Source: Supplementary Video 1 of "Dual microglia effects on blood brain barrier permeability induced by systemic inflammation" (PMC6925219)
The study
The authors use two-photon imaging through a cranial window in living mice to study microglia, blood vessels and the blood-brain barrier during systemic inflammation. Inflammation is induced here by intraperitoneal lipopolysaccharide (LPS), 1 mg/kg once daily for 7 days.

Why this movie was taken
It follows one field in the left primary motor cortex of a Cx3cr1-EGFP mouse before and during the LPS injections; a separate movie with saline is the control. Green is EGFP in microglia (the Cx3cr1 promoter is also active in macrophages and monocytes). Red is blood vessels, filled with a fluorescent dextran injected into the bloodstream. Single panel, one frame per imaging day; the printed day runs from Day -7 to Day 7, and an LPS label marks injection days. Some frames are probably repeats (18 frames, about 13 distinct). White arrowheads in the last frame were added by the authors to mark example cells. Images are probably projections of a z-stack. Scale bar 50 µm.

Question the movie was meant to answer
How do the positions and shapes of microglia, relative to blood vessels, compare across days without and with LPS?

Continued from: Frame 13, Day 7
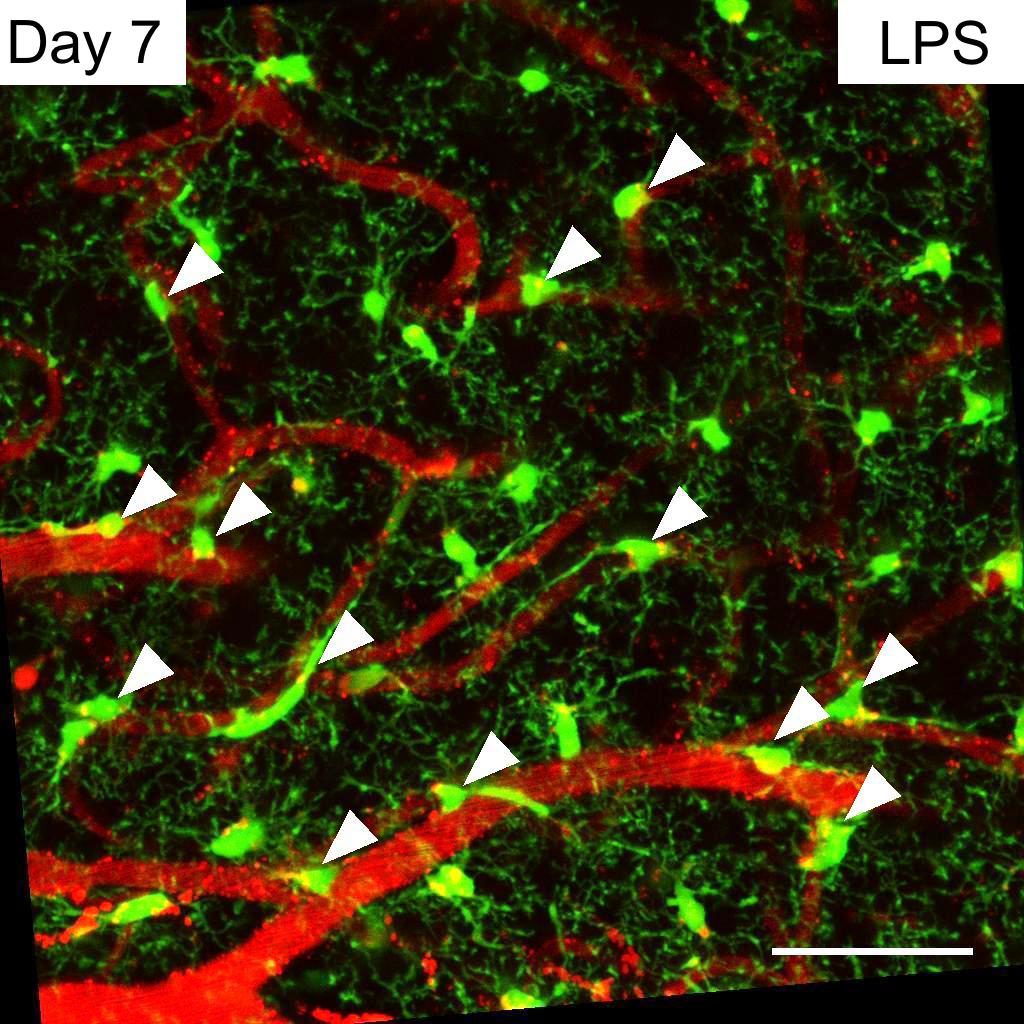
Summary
Microglia tile the cortex as regularly spaced cells whose fine arbors sample neurons and vessel walls, while endothelium, pericytes and endfeet form the barrier. From Day -7 to Day -1 most somata keep their places, but a minority shift by up to about 23 µm, and at least one reaches a capillary process-first. Systemic LPS acts largely through peripheral immune cells and endothelium, which probably pass cytokine and chemokine signals to microglia. By Days 1-3 a few cells reach a vessel in the same way, with steps no larger than at baseline. By Days 4-5 arrivals involve several capillaries, and some cells stretch along the wall. By Day 7 some attachments persist, such as the rod-shaped cell and those at two upper capillary sites, while others loosen and some long-standing vessel cells have gone, so contact is dynamic. Many microglia stay branched in the parenchyma. Extravascular dextran stays near a tenth of vessel brightness throughout, although small or brief leaks could be missed.

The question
The movie answers partly. Somata centred within 5 µm of a vessel number 11-14 of 24-32 before LPS, 14-19 on Days 1-4 and 18-24 of 36-40 on Days 5-7, a modest rise. Nearly half the projected field lies that close to a vessel, so some contact is overlap. Nine of the thirteen cells marked at Day 7 have plausible counterparts at the same sites by Day -1, and only four sites are filled during LPS. Some cells become rod-like or flattened, but one did so before LPS and most stay branched. Visible arbor and soma size vary with brightness. In the saline control movie somata barely move, yet this field was already more mobile than that before injection, so the contrast is not due to LPS alone. In other work microglial contact with vessels also rose after LPS, peaking at 4 days (PMC10217139). More fields and three-dimensional distances are needed.

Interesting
First, a process often contacts the vessel before the soma arrives, before LPS as well as during it, which suggests guided nuclear translocation as an ordinary capacity. Confidence is moderate, since days separate the images. Imaging every 10-30 minutes in three dimensions, with chemokine-receptor blockade, would test it.

Second, closely paired somata appear during LPS. Next to an upper capillary, one soma at Day 3 has a neighbour about 9 µm away at Day 5, and the two stand about 13 µm apart by Day 7. This could be division, relaxed territorial spacing, or entry from another depth or from blood. Confidence is low. EdU or Ki67 labelling, frequent imaging and fate-mapping of resident microglia would distinguish these.

Third, bright granules line vessels from before LPS and roughly double along the walls from Day 4. They may be dextran taken up by endothelium or perivascular macrophages over repeated doses, or autofluorescent lipofuscin. Confidence is high that they exist, low on their identity or link to LPS, since they also multiplied before injection in the paper's other LPS movie. An undosed control, CD206 labelling and electron microscopy would resolve it.

